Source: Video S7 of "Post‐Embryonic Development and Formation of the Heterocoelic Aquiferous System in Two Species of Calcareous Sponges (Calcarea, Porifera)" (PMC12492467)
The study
The authors collect larvae released by two calcareous sponges, Sycettusa hastifera and Paraleucilla magna, let them settle in dishes, and use live microscopy and fixed material to describe metamorphosis, the young juvenile, its water-canal (aquiferous) system and its skeleton.

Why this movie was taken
It is part of the description of the juvenile skeleton of P. magna. It shows a live, untreated post-larva about 24 h after settlement, by differential interference contrast (DIC) on an inverted microscope. There is no stain or fluorescent marker; grey levels are optical contrast only. The subject is triactines (three-rayed calcium carbonate spicules) and sclerocytes (cells associated with spicule formation); individual structures are not labelled in the frames shown. Single panel, after a title card. The card gives 15 s per frame; the file contains many repeated frames. No clock or scale bar is visible in the frames supplied.

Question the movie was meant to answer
How do triactine spicules and the cells around them change in shape and position over time in the juvenile?

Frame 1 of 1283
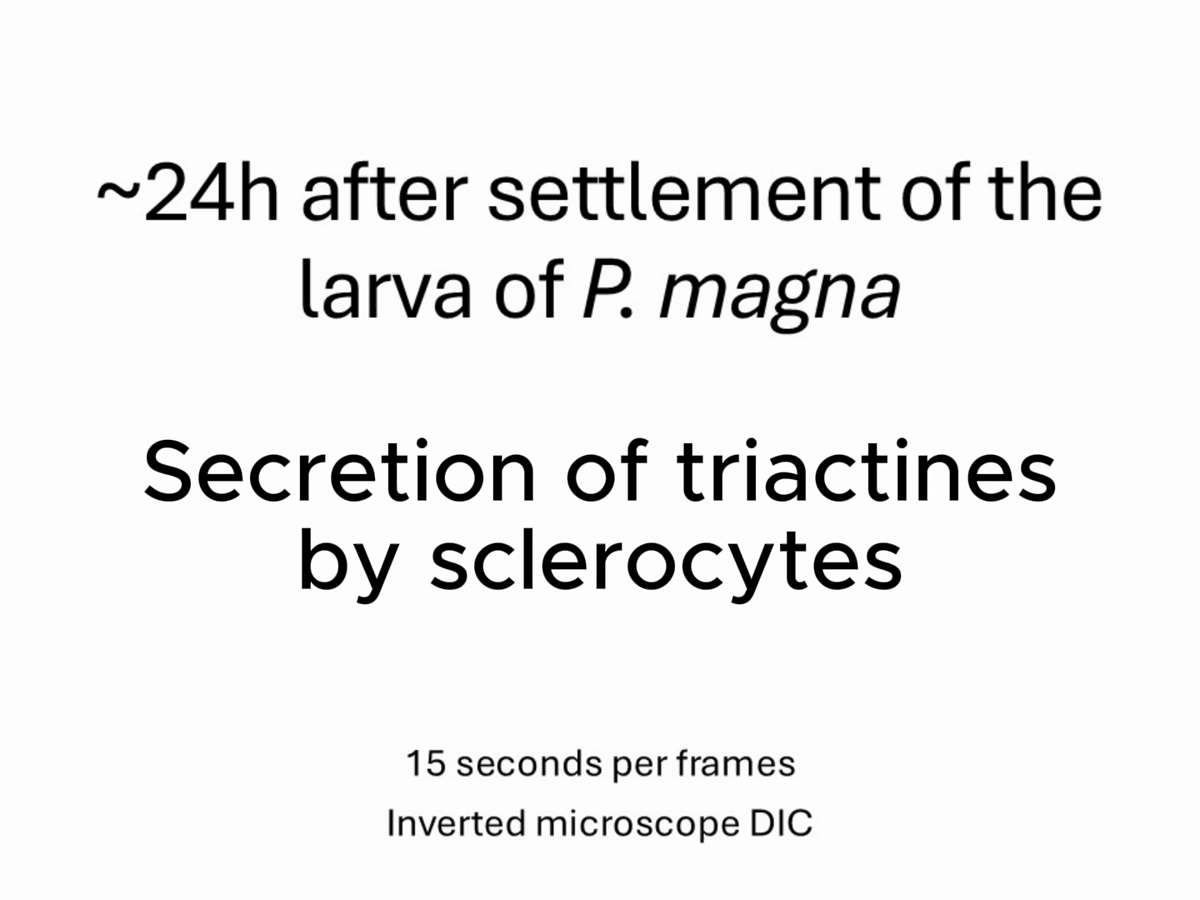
The system is a juvenile *Paraleucilla magna* about a day after its larva settled, at the stage when the animal is building its first mineral skeleton. In calcaronean sponges, earlier work indicates that the swimming amphiblastula reorganises after attachment: its granular cells are thought to become the covering pinacocytes, while its ciliated cells move inside and give rise to choanocytes, amoeboid cells and the sclerocytes (PMC13336810). These fates are inferred and have not been traced with vital markers.

Sclerocytes make spicules of magnesium-rich calcite. In other calcareous sponges, they work in groups, enclosing a sealed extracellular space into which they deliver calcium, bicarbonate and matrix proteins. A triactine classically begins with three sclerocytes that divide into six, giving each ray a pair: a founder cell near the growing tip that lengthens it, and, in some species, a thickener cell that adds mineral along its shaft (PMC5390275). The rays would stiffen and support the soft body.

The movie can test how closely cell position follows ray growth, and whether whole spicules are moved by the surrounding tissue. DIC shows refractive edges but does not identify cells, so a cell's role must be inferred from its contact with a spicule.

This frame is only the title card, giving the stage and announcing triactine secretion; it shows no tissue, so the number, size and activity of spicules and sclerocytes at the start remain unknown.

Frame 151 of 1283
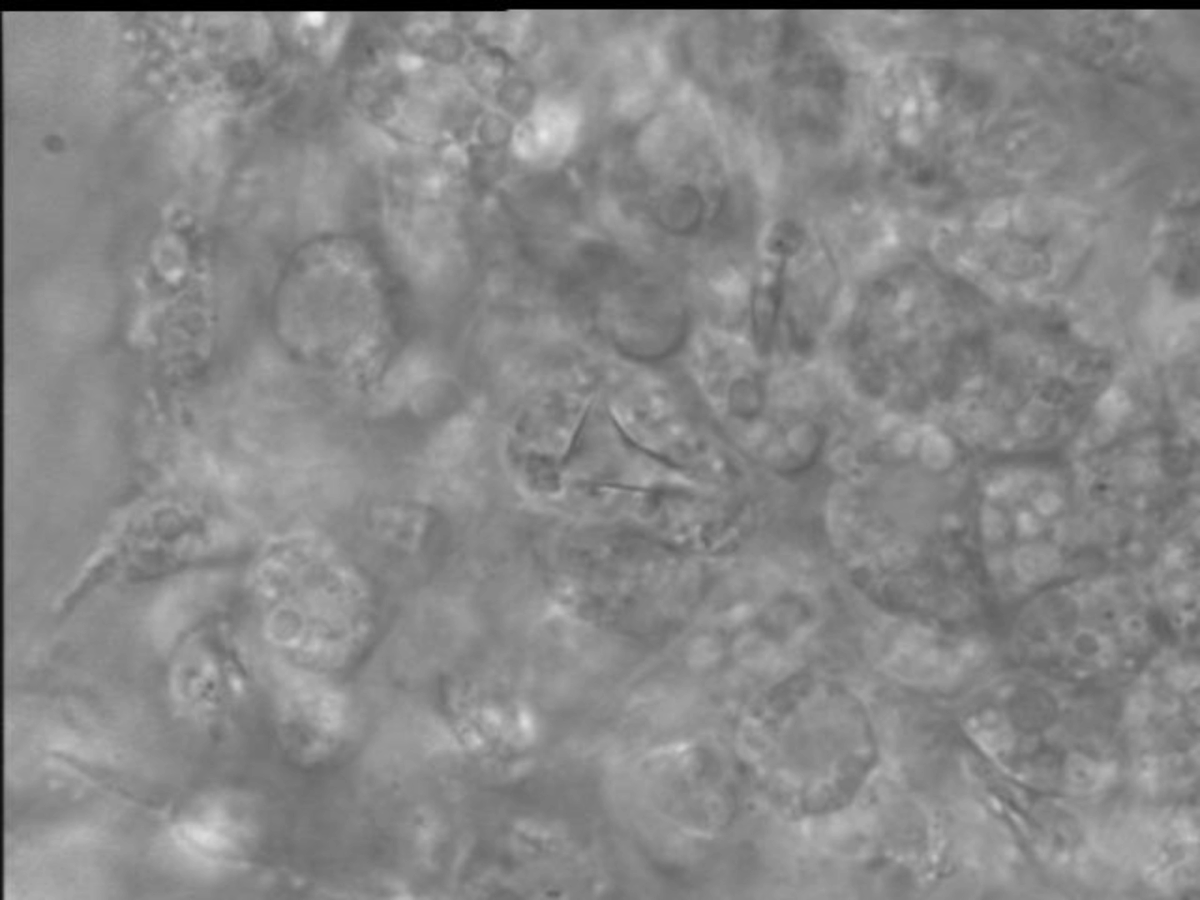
The juvenile is already mineralising: granular cells surround what is probably a very young triactine. Three thin, sharp edges frame a smooth three-cornered area, and granular cytoplasm lies against each side, as expected if a close group of sclerocytes encloses the space where calcite is deposited. The edges are most simply the margins between short rays that will extend from the corners, though they could be the walls of the enclosed space or three rays not yet joined. The number of cells cannot be counted, so the six-cell arrangement is not tested here, and founder and thickener cells cannot be told apart.

Slender refractile rods elsewhere may be other spicules or rays seen edge-on, suggesting that several are forming at once. Around them lie rounded, granule-filled cells, probably still carrying larval reserves, and at the body margin one cell has a tapered process. This is the first view of tissue, so it gives a starting state, not a growth rate.

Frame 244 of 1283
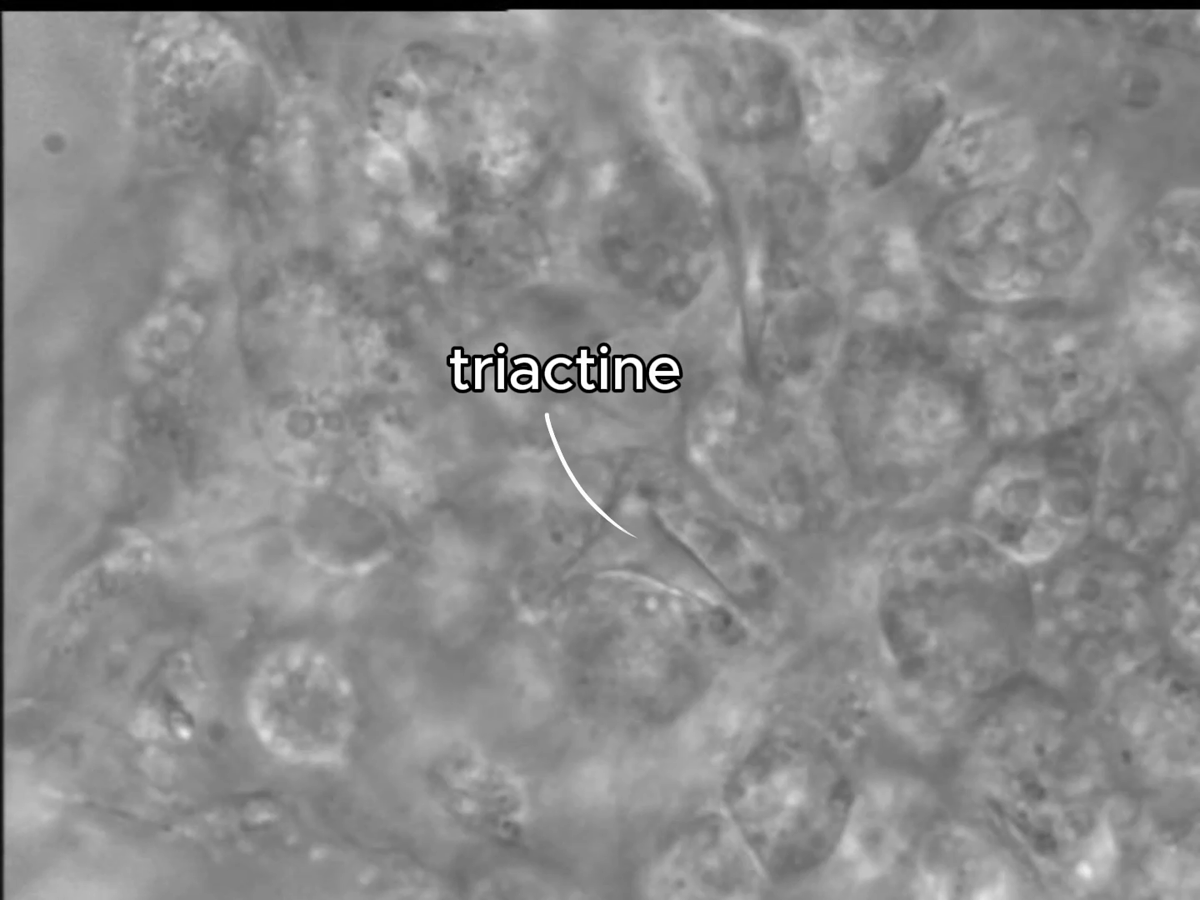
The sclerocyte group is keeping hold of its young spicule while the spicule lengthens and shifts through the tissue. The movie's label confirms a triactine, and its concave sides now run into drawn-out corners, which supports the earlier reading of margins between short rays and weakens that of three unjoined rays. One ray looks clearly longer, with a granular cell stretched along its side and dark granules near its tip. These are the places expected for a thickener and a founder cell, but position alone cannot assign those roles. Mineral addition at the tip probably explains the growth, though tilt of the spicule could exaggerate it.

The triactine has also turned and moved away from the neighbouring rod-like spicule, whose near end shifted much less, so this is not simply drift of the whole view. Probably the attached sclerocytes and surrounding cells pull or push it: nearby rounded cells also move and change outline, suggesting a fluid, actively rearranging tissue.

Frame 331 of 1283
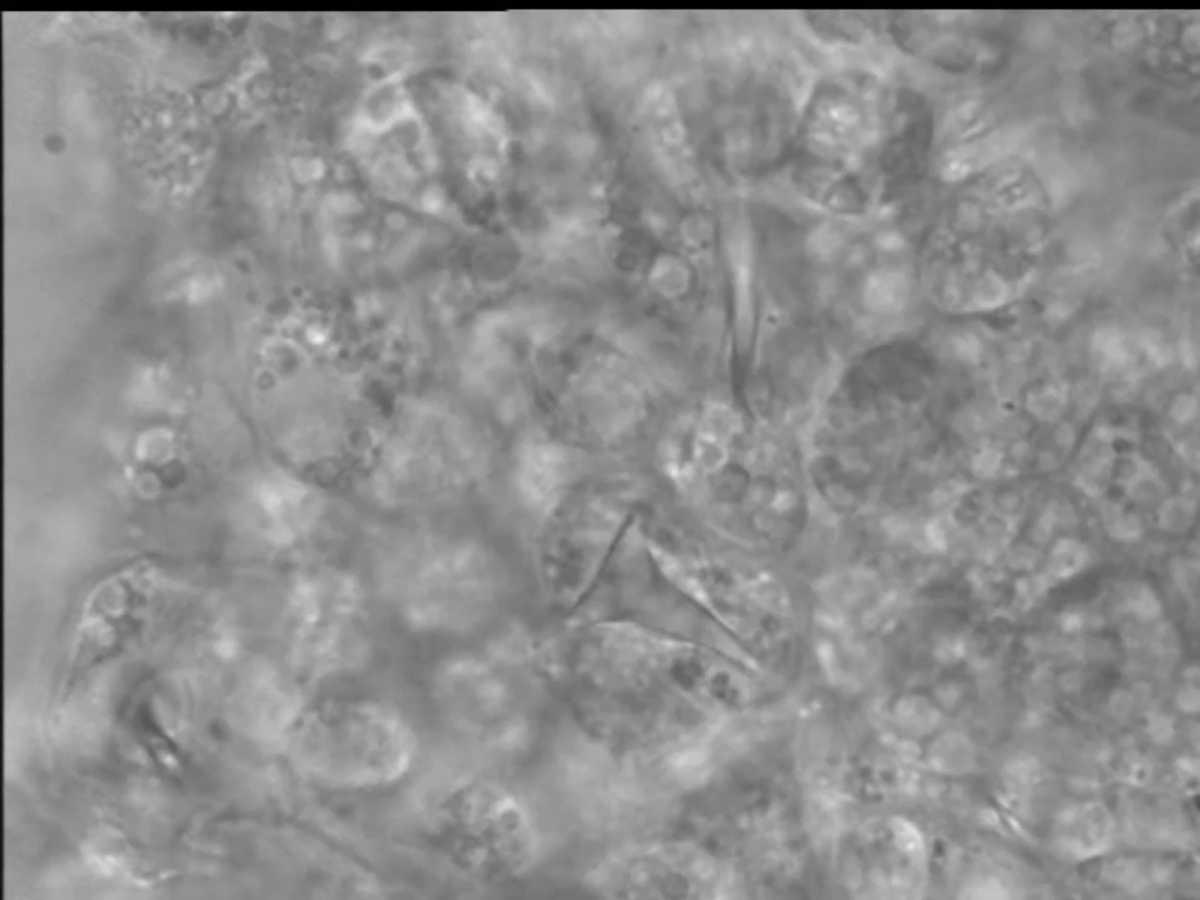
The sclerocyte group stays around its triactine, which now shows three distinct rays, while the surrounding cells keep rearranging. All three corners and concave edges have gradually become sharp, probably because the spicule has tilted to lie flatter in the focal plane. The longer ray still exceeds the others with every corner in view, so its lead is probably real. It reaches slightly farther than before, and about half as far again as when tissue first appeared, although tilt and added calcite cannot be fully separated here. The neighbouring rod's sharp tip also advances along the rod's own line while its bright shaft stays put, which fits tip growth or a tilt into focus.

Granular cells fill the spaces between rays, one against each concave side; their nuclei and boundaries are too unclear to test the six-cell arrangement. The dark granules now sit behind the long ray's tip, inside or beside the cell along its lower side, which weakens my earlier hint of a founder cell there.

Nearby granule-filled cells shift and change outline more than the triactine moves, so the spicule is probably anchored by its own cells, with the looser tissue flowing past.

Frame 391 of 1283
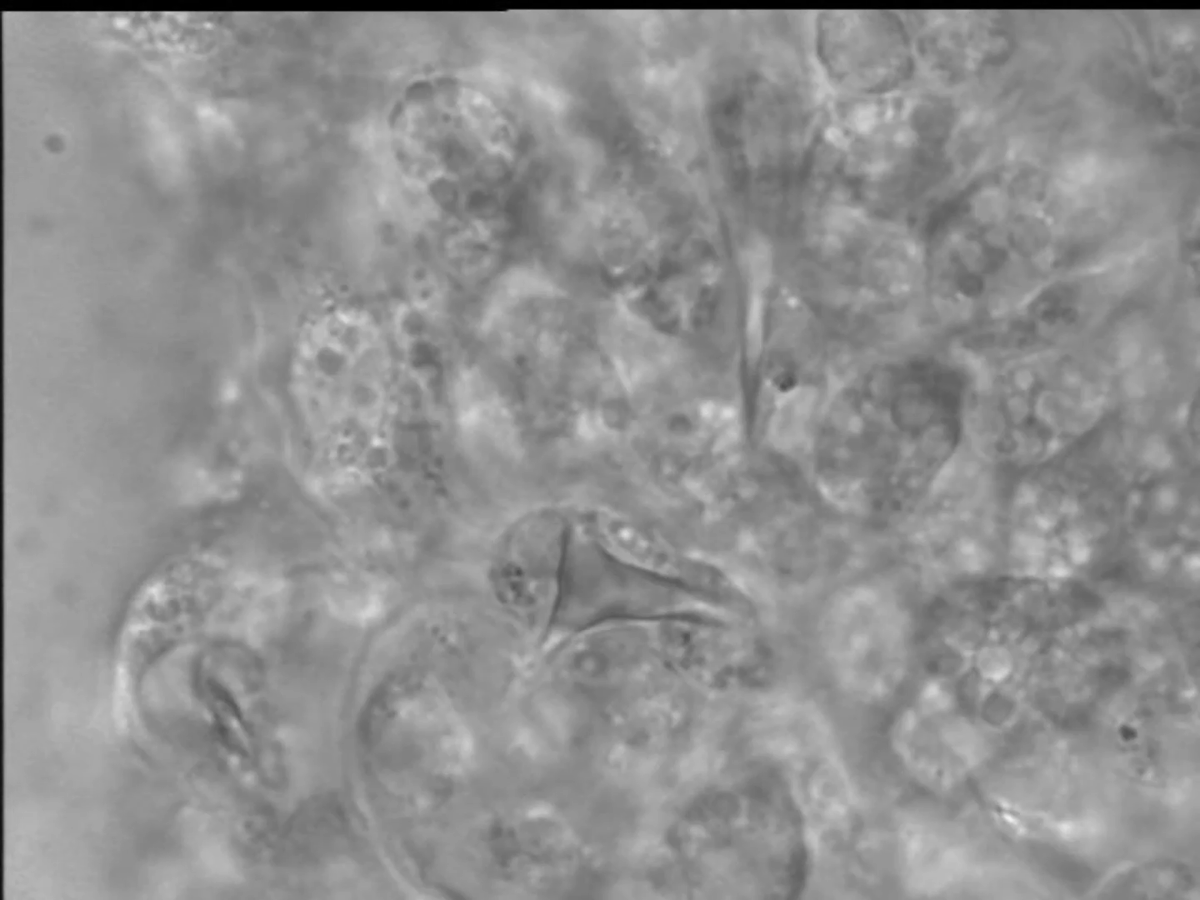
The sclerocyte group and its triactine are now turning together as a unit. The long ray swings by roughly twenty degrees, gradually at first and faster later, with its base moving toward the body margin before its tip follows. The corners keep nearly the same spacing, so the spicule rotates rigidly and lengthening is not detectable here; calcite may still be thickening the rays.

The cells stay fitted to it: a rounded, granule-bearing cell comes into clear outline between the two short rays, and stretched granular cells line both sides of the long ray. Three cell bodies, one per side, are thus suggested, though deeper cells could be hidden.

The body margin itself now begins to draw in, and a small spicule lying beneath its curved, granular surface layer moves inward with it, opposite to the triactine, which rules out simple drift. That layer is probably the covering of pinacocytes; contraction or reshaping there, with local pulling or crowding, could drive both movements. My earlier picture of an anchored spicule with tissue flowing past is therefore too static: its cells hold it, but the whole complex is mobile.

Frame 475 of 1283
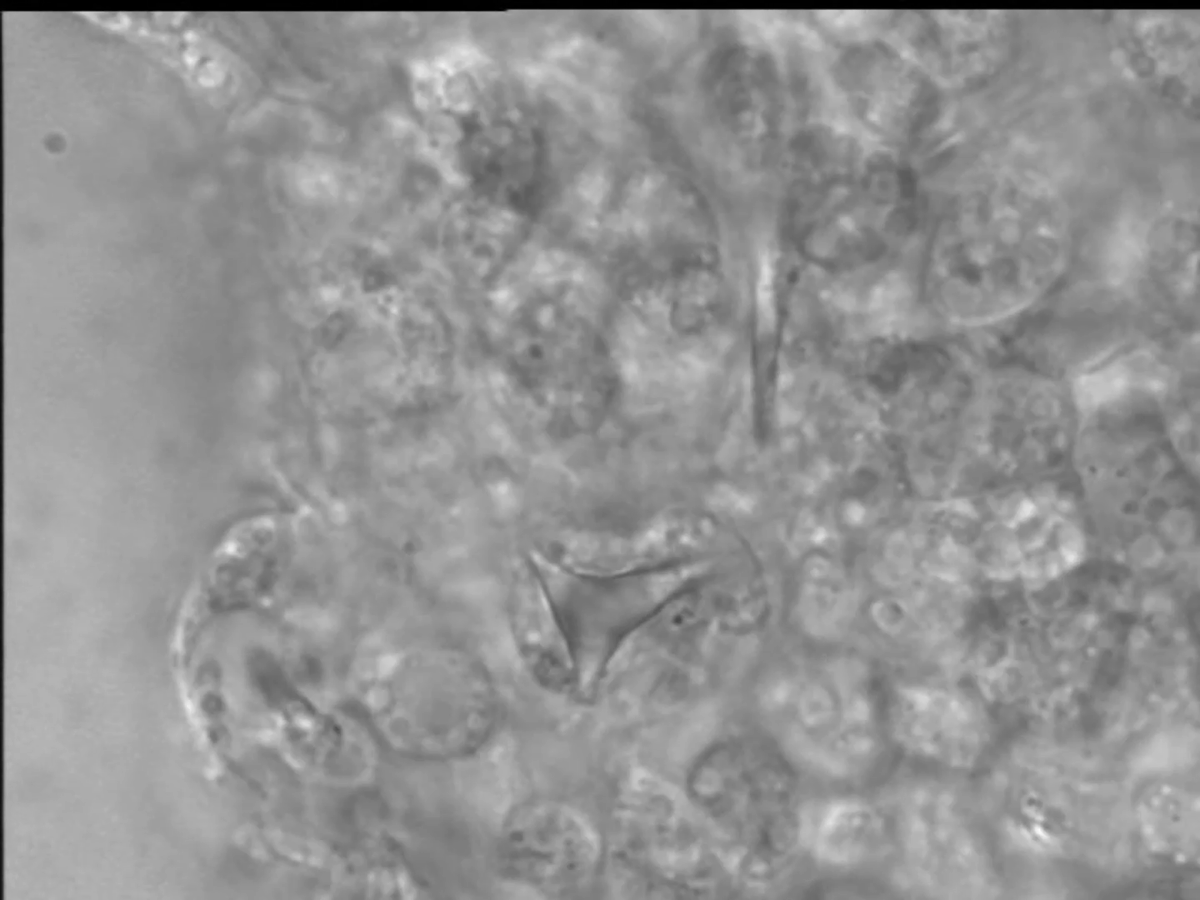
The sclerocytes reshape themselves around the triactine as it turns, so their fit to the mineral is dynamic. The cell between the two short rays begins as a rounded cap, then flattens into a thin strip; its granules spread along the edge and end near one short ray's tip. It may be spreading to deposit calcite along the rays, as a thickener would, although rolling around the spicule could look similar. Another granular cell now curves around the long ray's tip, a plausible founder position.

The triactine turns about thirty degrees, mostly in the second half of the interval, while the neighbouring rod barely shifts, so the force is probably local. The short-ray tips now lie farther apart, while the long ray is no longer than before and its tip fades beneath the curved cell. It still reaches well beyond the other two. Short-ray growth could explain the wider base, but the fading tip suggests that tilt contributes.

The margin keeps drawing in and carries the small spicule farther inward beneath its surface layer.

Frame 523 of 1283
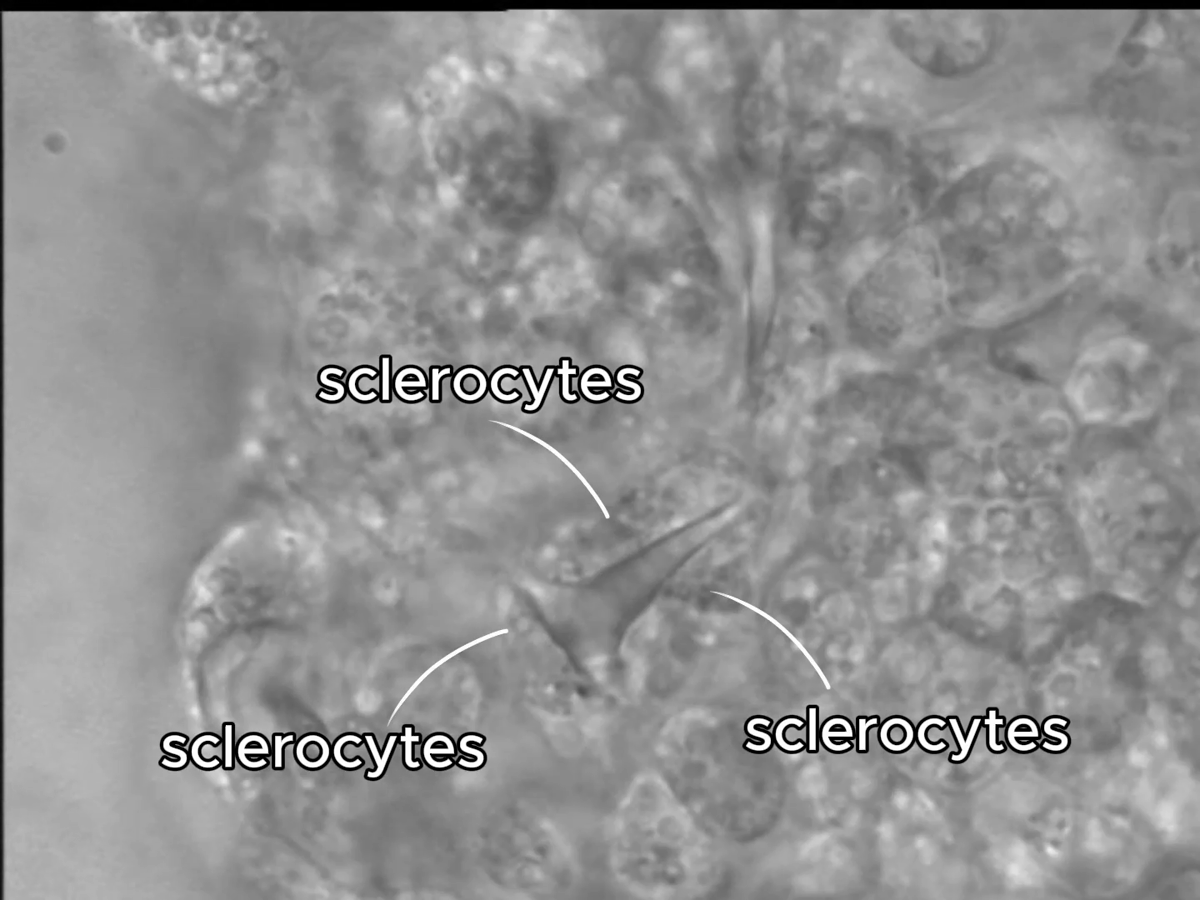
The sclerocytes stay attached to the triactine as it turns another fifteen degrees or so. The movie's labels now name sclerocytes along all three sides, confirming the group inferred earlier; the plural hints at more than one cell per side, but the six-cell arrangement still cannot be counted.

The long ray now reaches about a quarter to a third farther than at the start of the interval, and farther than at any earlier time, while the short-ray tips keep nearly the same spacing. Part of this is probably the ray levelling back into focus after the last tilt, but passing its previous best length favours new calcite at its tip. Granules beside one short ray shift to lie beneath its tip, as if that cell slides or rolls around the mineral; a founder role there is only possible.

Inclusion-filled cells deeper in the body press together along straighter shared borders, and a tapered cell appears between them. Such crowding could help turn the spicule. The marginal spicule blurs, so its inward movement can no longer be followed.

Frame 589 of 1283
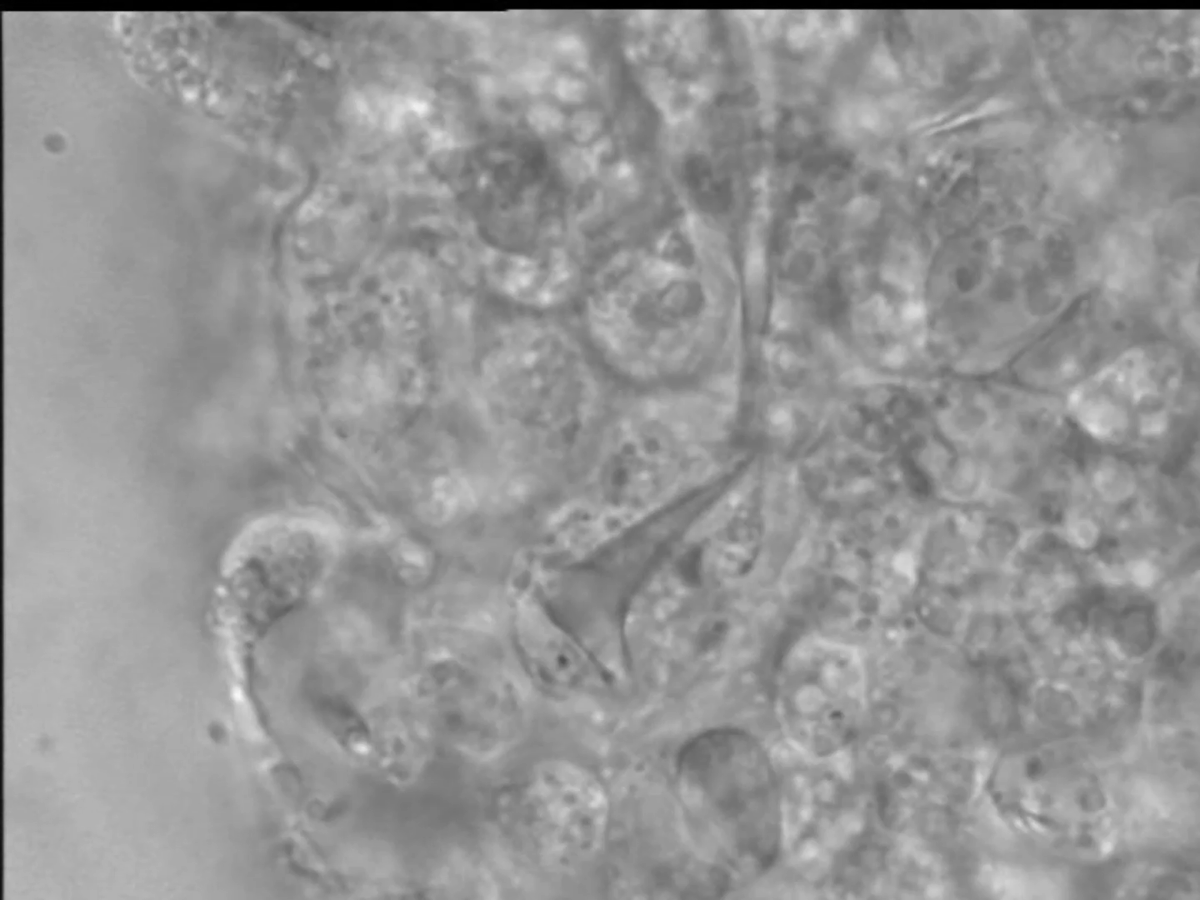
The triactine's rotation has nearly stopped, while its sclerocytes keep changing shape against it. The long ray turns by less than ten degrees, all of it late, but reaches roughly a seventh farther, almost to the end of the neighbouring rod, while the short-ray tips keep about the same spacing. Lengthening of one ray with the base unchanged fits calcite addition at its tip, but a late focus shift, or that ray lying flatter, could add to the view.

The cell between the short rays, flattened before, now bulges as a clear, thin-walled compartment with a few dark granules. Such reversal weakens my idea that its flattening marked deposition. Along each side of the long ray, granules now form separate clusters, one near the tip and one closer to the base, which would fit founder and thickener cells, though without nuclei or boundaries the pairing remains a guess.

At the margin, the granular surface layer has gradually drawn inward, and the small spicule beneath it, visible again, lies deeper, so their inward movement did continue.

